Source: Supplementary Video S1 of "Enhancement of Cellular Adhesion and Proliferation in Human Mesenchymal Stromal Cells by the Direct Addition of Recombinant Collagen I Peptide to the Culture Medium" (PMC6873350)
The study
The authors test a xeno-free recombinant peptide based on type I collagen (RCP, rich in the RGD cell-binding sequence). They add it directly to the culture medium instead of pre-coating the plate, and examine cell adhesion, growth and gene expression.

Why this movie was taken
It belongs to the adhesion assay. Human MSCs in 12-well plastic plates were imaged by time lapse in a BioStation CT. The images are greyscale with no fluorescent marker; the authors score a cell as unattached when it looks bright and as attached when it looks darker, and count bright spots in each image. Four panels: upper left, DPBS (buffer control, no RCP); upper right, RCP 0.028 µg/mL; lower left, RCP 2.8 µg/mL; lower right, RCP 28 µg/mL. The methods give counts every 3 min; the movie's own interval and total duration are not stated, and no clock or scale bar is evident in the frames supplied. The exact MSC line and medium are not stated for this movie.

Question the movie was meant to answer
How does the appearance of the cells change over time in each panel, and does the timing or extent differ between RCP concentrations and the control?

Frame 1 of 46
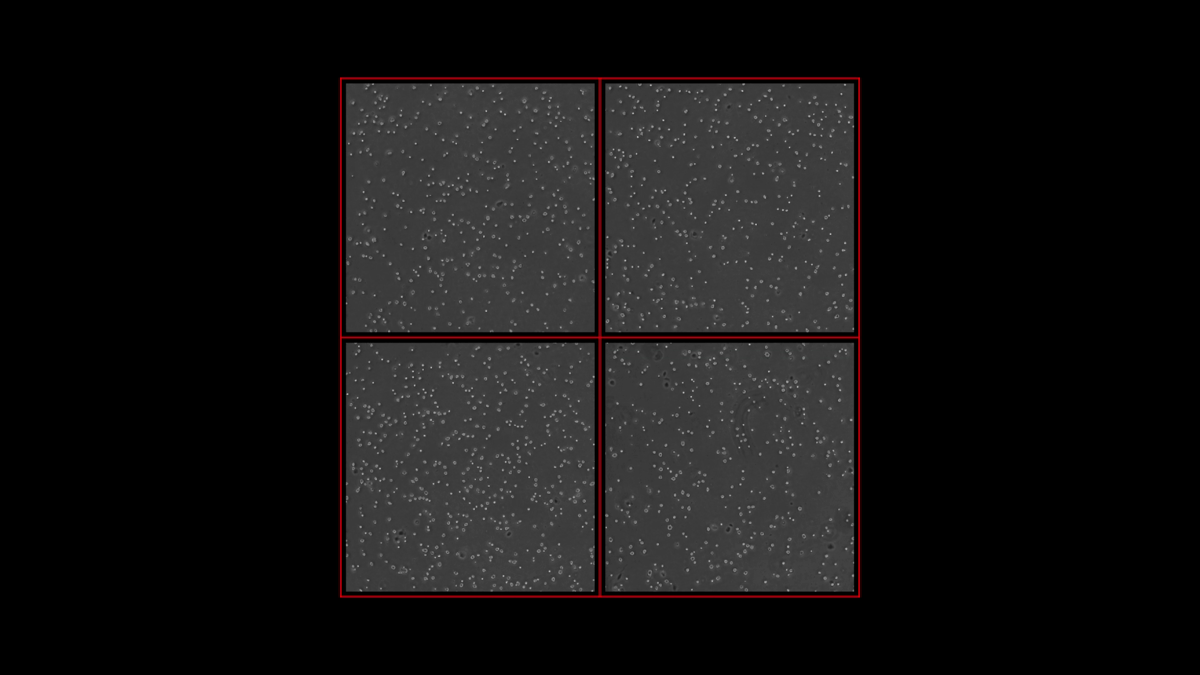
The MSCs have just been seeded as single cells, and nearly all are still round and unspread: in every panel they appear as small bright dots or rings. A detached MSC is pulled into a sphere by its cortical actomyosin, and that thick, refractile body makes it bright here. To attach, its integrins must bind ligand on the plastic. In other adherent cells, engaged integrins cluster, recruit talin and vinculin, and signal through FAK and Rac to drive actin protrusion, so the cell flattens, thins and loses its brightness.

On bare plastic, ligand normally comes from adsorbed serum or medium proteins, or from matrix the cells secrete. RCP, dissolved in the medium, probably has to adsorb to the plastic to offer its RGD sites. If it is unfolded like gelatin, the likely receptors are α5β1 and αvβ3, because in native triple-helical collagen the RGD is too constrained to bind them (PMC5007264). RCP that stays soluble could instead occupy those receptors and compete. The dose series therefore asks whether added ligand limits how soon cells flatten.

The populations do not start quite equal. Bright cells number roughly 420–475 at 2.8 µg/mL against 310–380 elsewhere, so fractions will tell more than raw counts. A few bodies are already dark, about 6% of those scored at 28 µg/mL but only 1–2% in the other wells; some look like cells that flattened before filming, and a few elongated ones may be debris or marks. Brightness reports shape, so a weakly bound round cell would still score as unattached.

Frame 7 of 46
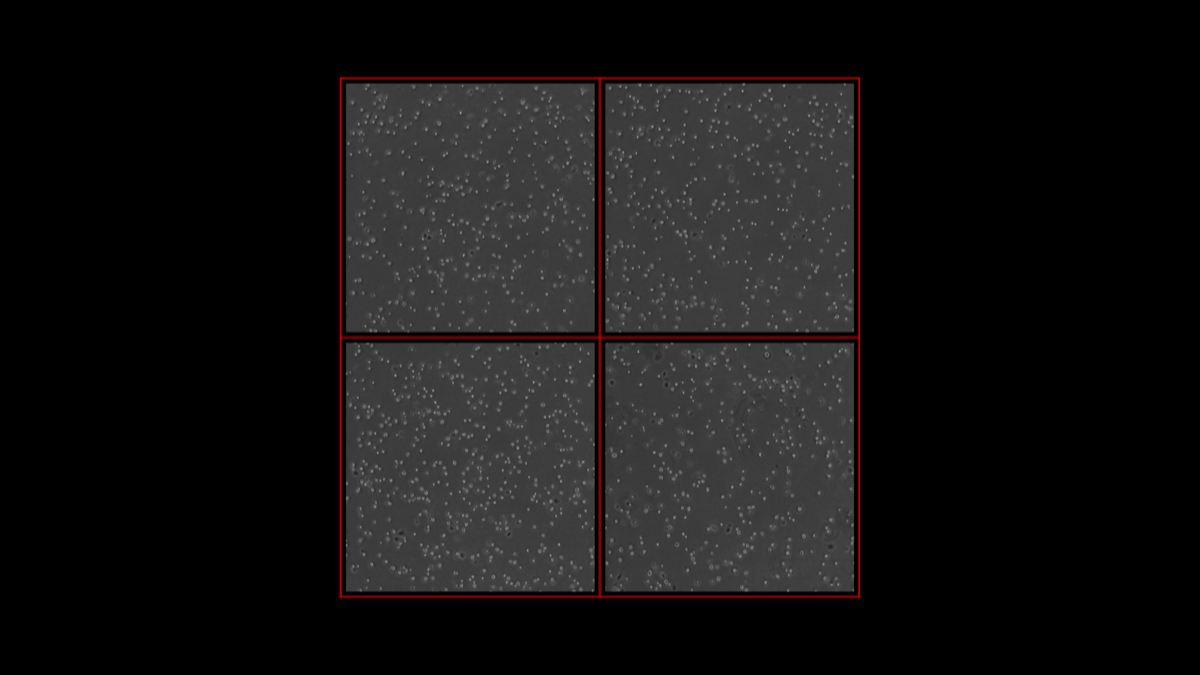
The MSCs are still mostly round, but a scattered minority in every panel has probably begun to flatten: these cells are now duller and wider, with a faint grey body or a diffuse halo in place of a compact bright dot. This frame averages two successive images, so a slight softening of all cells should not be read as attachment; in the sharp images on either side the bright cells have fallen by only about 5–15%.

Most cells keep their places relative to their neighbours, so they have settled onto the plastic and are not drifting. That fits early tethering by a few integrin bonds, although a sedimented, unbound cell in still medium would also stay put. Flattening should lag behind contact because adhesions must cluster and actin must push the edge outward against cortical tension. The uneven start probably reflects cell-to-cell differences in settling time, integrin display or recovery from detachment.

No RCP dose is clearly ahead of the buffer control yet. The 28 µg/mL well has lost marginally more bright cells, but within the scatter of a single field.

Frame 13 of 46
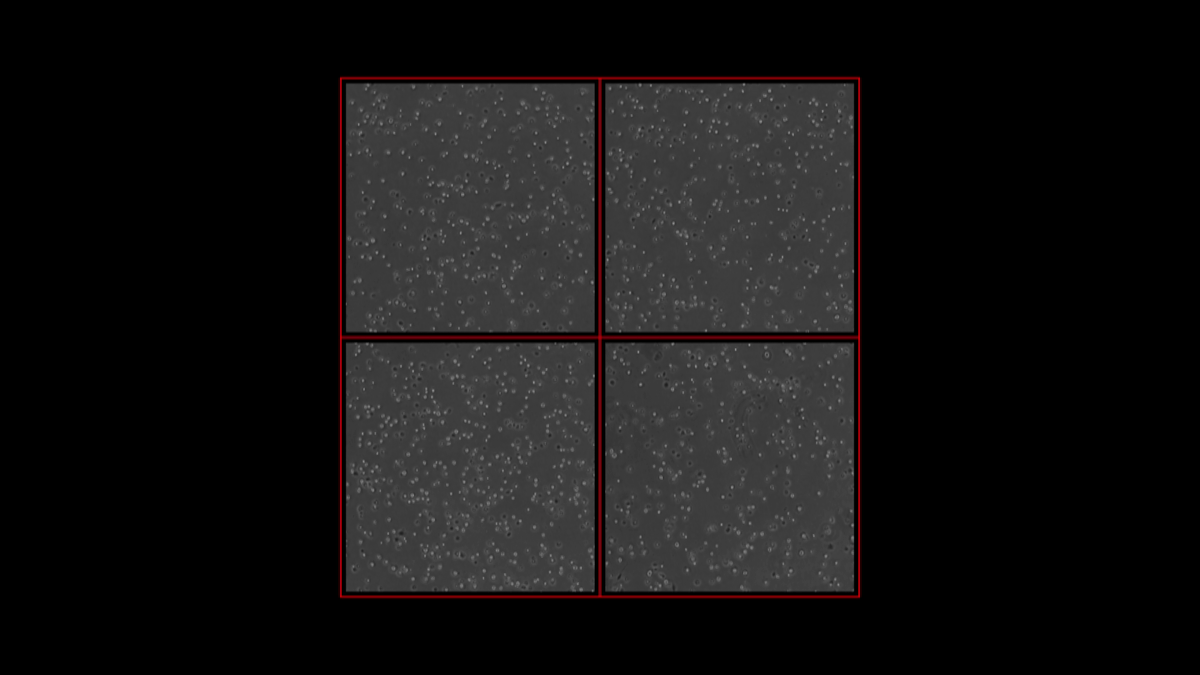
More MSCs are now passing from tethered spheres to thinner, attached cells. In all four wells, some cells that were bright have widened into grey discs with a faint rim and then turned into dark spots. These cells stay dark in every following image, so this is a real change of shape and firmer evidence of attachment than the dulling noted earlier. Probably their integrin contacts now hold well enough for actin to push the edge outward and lower the cell body, but no long processes are resolved.

Most darkened cells sit among neighbours that are still bright, and both keep their places. In the crowded 2.8 µg/mL well, a short row of adjoining cells turns from bright through grey to dark almost together, without moving. Such groups are exceptions: overall, close neighbours darken at times no more alike than chance would give, so each cell seems to cross the threshold largely on its own, without a wave spreading from cell to cell.

The buffer control is darkening too, so attachment can start without added RCP, probably on adsorbed medium proteins or cell-made matrix. Fully dark cells are still no more than about one in ten, most cells remain bright everywhere, and no dose is clearly ahead.

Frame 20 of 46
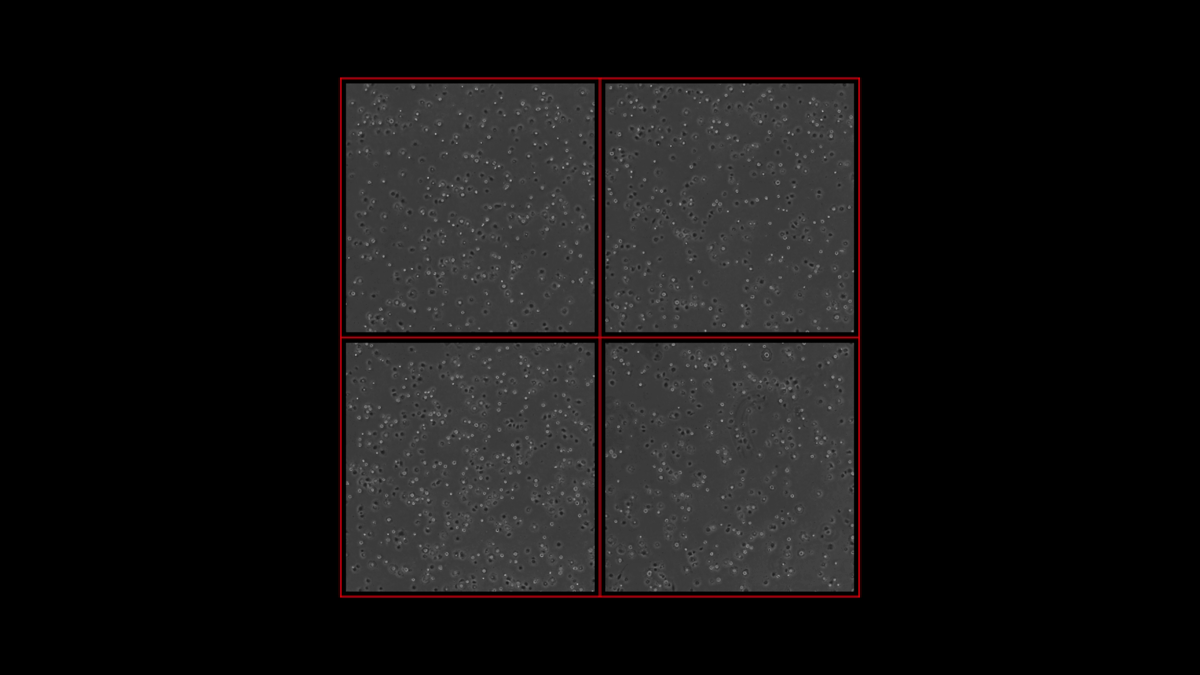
Attachment is now spreading through the population: many MSCs that were still round have lowered and thinned, so each well has become a mixture of dark cells and bright, rounded ones. The previous frame averaged two images and looked soft, but the sharp images after it show the change is real: bright cells are down to roughly half to 60% of their starting number, and cells that have turned dark stay dark and in place, as expected if adhesions are holding.

The steady accumulation of attached cells, with bright cells left between them, supports individual thresholds. Early bonds probably recruit more integrins and bring actin to the contact, making the change self-reinforcing. Most dark cells are compact, so this is mainly flattening, but a few are already drawn out: at 28 µg/mL, one cell that was round and bright earlier has become oval and then pointed soon after darkening. In fibroblasts and cancer cells, spreading can be isotropic or anisotropic from the start (PMC6310885), and both modes probably occur here.

All three RCP wells are now somewhat richer in dark cells than the buffer control, about 28–30% against 21% of scored cells. That would fit added RGD ligand speeding attachment, but each condition is one field, and the 28 µg/mL well began with about 6% dark bodies, which accounts for much of its lead. No dose order is evident. There is no obvious sign that 28 µg/mL blocks attachment through soluble competition.

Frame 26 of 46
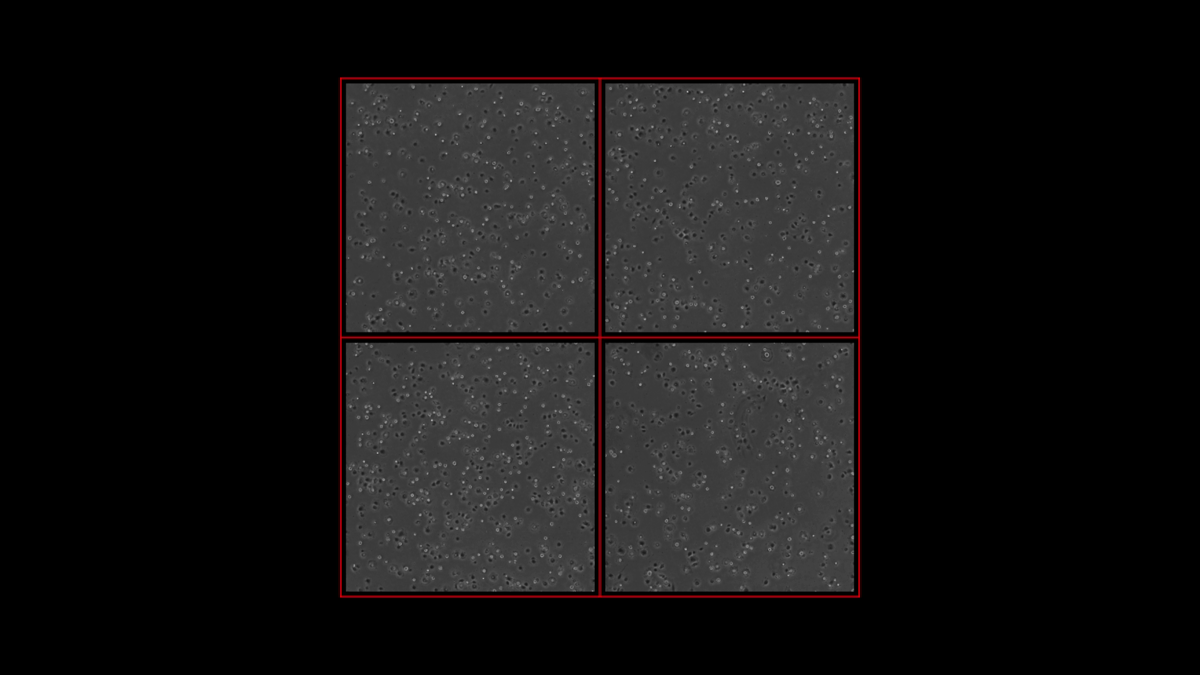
The MSCs keep crossing from round to flattened, and dark, attached cells are approaching the number of bright ones: roughly two in five of the scored cells in each RCP well. The change builds gradually with no sudden jump, and darkened cells hold both their state and their place, so new adhesions are outlasting the cortical tension that would round the cells up again. In the 0.028 µg/mL well, a tight group that was mostly pale now contains several dark bodies. Its members could simply have matured at similar times, and nothing spreads outward from them.

The buffer control has also gained many dark cells, to a little over a third, and its bright cells have fallen to about half the starting number, as in the RCP wells. The earlier difference has therefore narrowed. If it is real, RCP probably hastens attachment more than it decides whether cells can attach, with adsorbed medium proteins or secreted matrix supplying slower ligand in the control. No dose order is clear.

Bright cells persist in every well; some may be slow, others damaged and unable to spread. Most outlines remain compact, but a minority, most readily found at 28 µg/mL, are oval or pointed. Polarised actin and traction have probably begun to act in those cells, while the typical long MSC shape is not yet common.

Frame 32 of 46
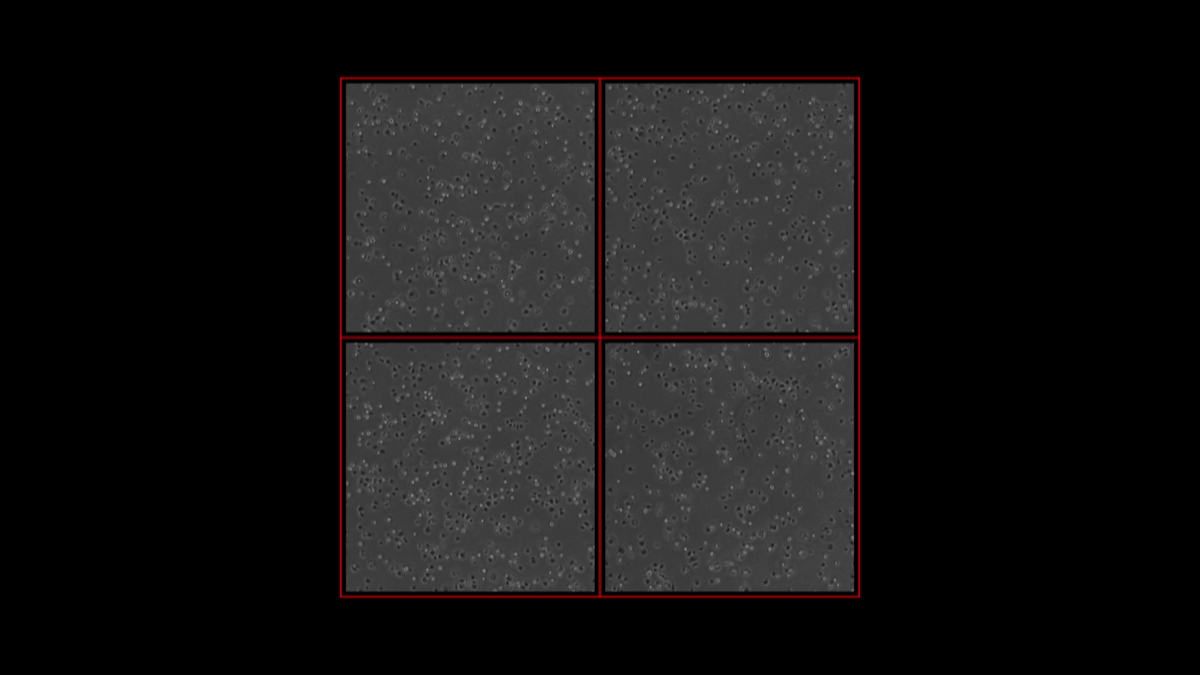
The MSCs go on attaching at nearly the same pace as before. This frame is an average of two successive images, so bright cells look smeared and dim, but the sharp images on either side show more cells turning dark: from under two in five to about half of those scored in every well. In individual cells, grey centres with a wide rim become fully dark, the expected sequence as a spreading cell thins.

Dark cells in all four wells stay dark and keep their places beside the same neighbours. Their contacts are therefore lasting, probably because integrin clusters coupled to actin are being renewed as fast as individual bonds break. The cells still bright may be limited by ligand, integrin activation or damage from detachment; this interval cannot separate these.

The buffer control remains a few percentage points poorer in dark cells, but it has lost about the same share of its bright cells as the RCP wells. Any RCP advantage is now small, and no dose order emerges. Most outlines are still compact, with an oval or pointed minority.

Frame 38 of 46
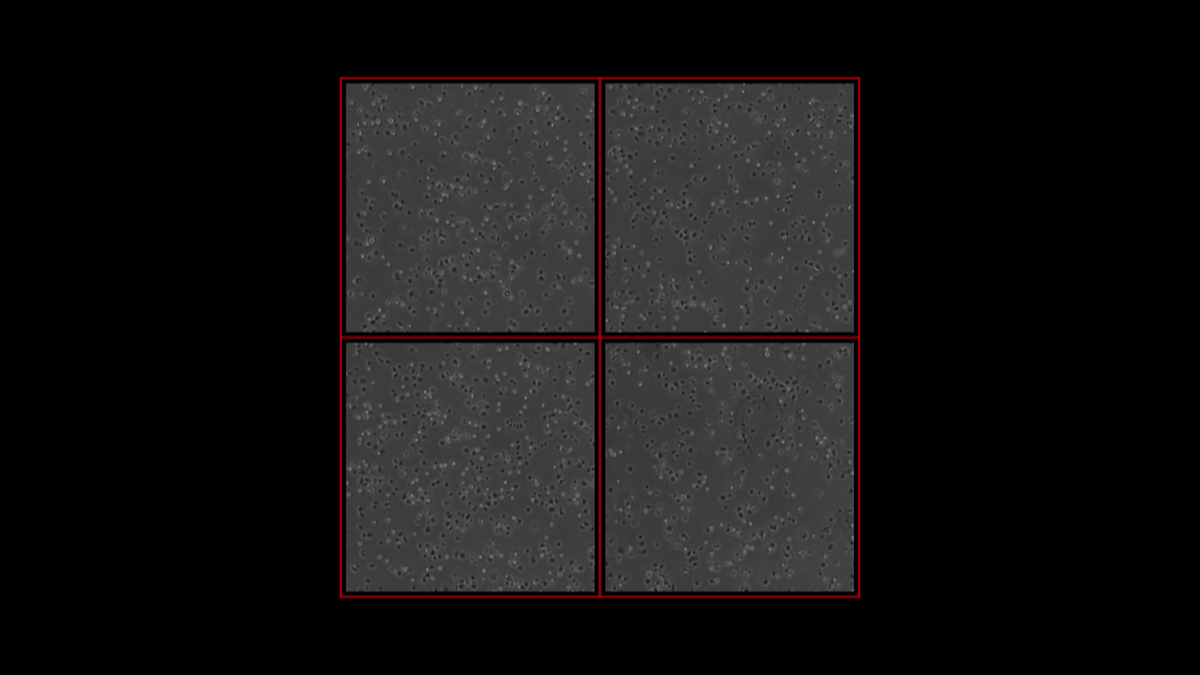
The slower MSCs are thinning, adding modestly to the attached population, and dark cells now roughly match or outnumber bright ones in every well. Judged in the sharp images around this averaged frame, some compact bright cells, clearly seen in the crowded 2.8 µg/mL well, have become duller or ring-like with a greyer centre, while others remain bright. The grey-centred cells are probably in between: adhesions have started to lower the body, but not enough to make it fully dark.

Cells that were already dark keep their state and place, including the short row at 2.8 µg/mL. Each remaining bright cell is now less likely to convert from one image to the next than at the earlier peak, roughly 2–8% against 11–17%. That slowing is expected if the laggards have fewer active integrins, less ligand beneath them or damage from detachment.

The buffer control is also darkening, and bright cells persist in every well, so RCP is not required for attachment. No dose order is clear. Most dark cells are compact, but at 0.028 µg/mL an isolated cell has lengthened from an oval into a short spindle without leaving its place, so polarised spreading is now resolved in at least some MSCs. Its adhesions at opposite ends probably resist enough actomyosin tension to stretch it.

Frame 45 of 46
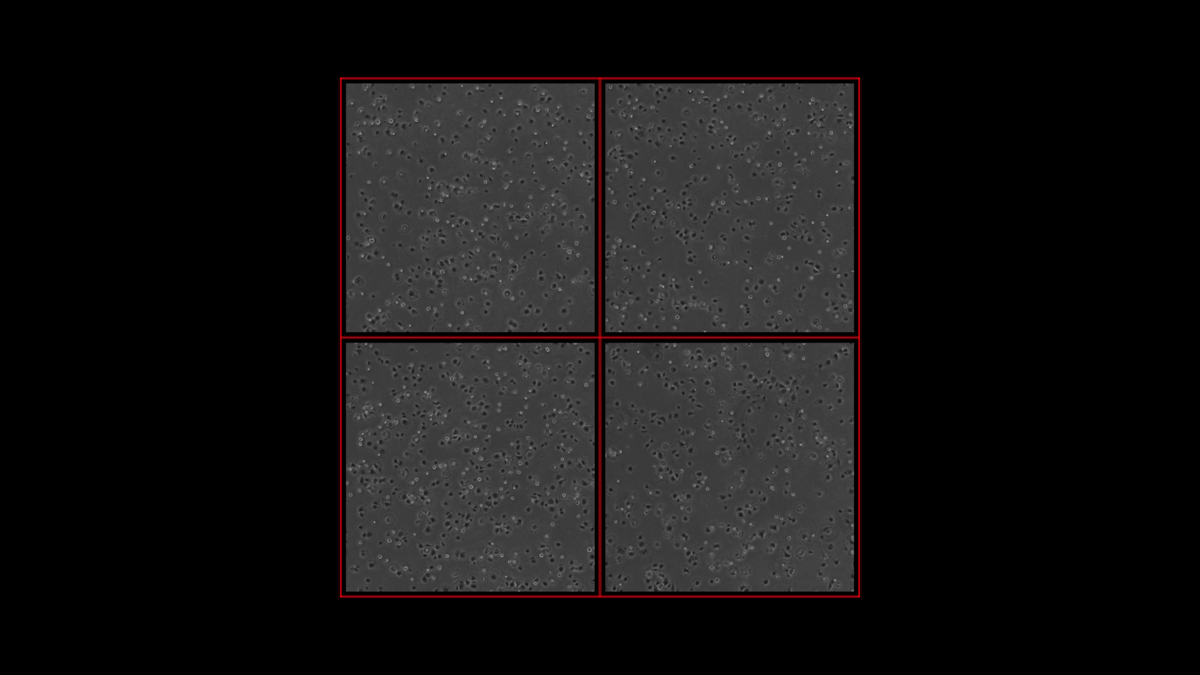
Some attached MSCs are moving further from simple flattening to polarised spreading. Angular or drawn-out dark bodies become more common over this interval, and the spindle already present at 0.028 µg/mL lengthens and narrows. At 28 µg/mL, a cell that had become pointed much earlier now bears tapered ends. Probably adhesions at opposite edges carry enough actomyosin tension to pull these cells out along an axis; in other cells, spreading without mature focal adhesions occurs but polarity fails (PMC4686655).

The slow remainder keeps shrinking: dark cells now make up about 56–66% of those scored, and bright ones have fallen to about 30–40% of their starting number, with small bright rings persisting in every well. Dark cells still hold their places, so this is spreading in place, without evident migration.

The control has drawn-out cells too, about one in ten of its well-separated dark bodies, similar to 0.028 and 2.8 µg/mL. Only 28 µg/mL looks slightly richer, at about one in six, and it also has the fewest bright cells left. A modest effect at the highest dose is possible, but that well began with more dark bodies, a few of them elongated, so the movie does not establish that RCP promotes polarised spreading.

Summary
Freshly seeded MSCs settle as spheres, bind the plastic, flatten in place and, in a minority, spread along an axis. At frame 1 nearly all were round and bright, with a few dark bodies already present at 28 µg/mL. Cells widened into haloed grey discs and then darkened: about one in ten were dark around frame 13, 21–30% at frame 20, 36–41% at frame 26, about half around frame 32 and 56–66% at frame 45. The change was gradual, almost never reversed, and slowed among the last bright cells. A few cells were drawn out by frame 20, and more by frame 45.

The 46 frames hold only 15 distinct images, most shown two or three times, with averages of successive images between some of them (frames 7, 13, 32 and 38 are averages). If each distinct image is one 3 min reading, which is not stated for this movie, frames 1 to 45 span about 42 min. That would suit other mesenchymal-type cells, which spread fast for 5–20 min and then slowly for 30–120 min (PMC6310885).

In other adherent cells, integrin clustering, talin linkage to actin and Rac-driven protrusion overcome cortical tension. The lasting, in-place darkening fits that sequence, but no molecule is visible here. RCP probably adsorbs to the plastic and adds RGD ligand; the control's attachment implies other ligands, probably adsorbed medium proteins or secreted matrix.

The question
The movie answers this partly. Cells change from bright to dark in every panel, so attachment by the authors' criterion proceeds with or without RCP. At frame 20 the RCP wells are somewhat ahead: 28–30% dark against 21% in buffer, with 52–56% of the starting bright cells left against 60%. By frame 45 buffer has caught up with 0.028 and 2.8 µg/mL (56–58% dark, 35–38% bright left), while 28 µg/mL is modestly ahead (66% dark, 30% left), though it began with about 6% dark bodies. This suggests RCP may bring attachment forward, but it is not required. I cannot rank the three concentrations: the differences are a few percentage points, scores depend on the brightness cut-off, and one field per condition is shown. Replicate wells, scored cell by cell from their own starting state, are needed.

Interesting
First, cells flatten at very different times, even beside one another, and some are still bright at frame 45. Apart from occasional groups, such as the row at 2.8 µg/mL that darkened by about frame 13, close neighbours are no more alike in timing than chance. Integrin levels, local ligand or detachment damage could differ between cells. I am confident of the spread in timing, not its cause. Tracking single cells with a viability dye and integrin staining would test this.

Second, some cells become oval or pointed soon after they darken, while others stay round throughout. By frame 45 drawn-out cells are about one in ten of the well-separated dark bodies in buffer and the two lower doses, and about one in six at 28 µg/mL. Polarity may therefore be set early in some cells, largely independently of RCP; an effect of the highest dose is possible but my confidence is low. Higher-magnification imaging, aligned to each cell's attachment time, with RGD-blocking peptide, would test this.

Third, at 28 µg/mL several cells lie along a curved mark in the plastic, and one at its end is already wedge-shaped by frame 14. The mark could guide their shape or trap protein, but cells were already lined up there at frame 1, so settling may explain the row. My confidence is low. Deliberately scratched wells with and without RCP, measuring cell orientation, would test it.

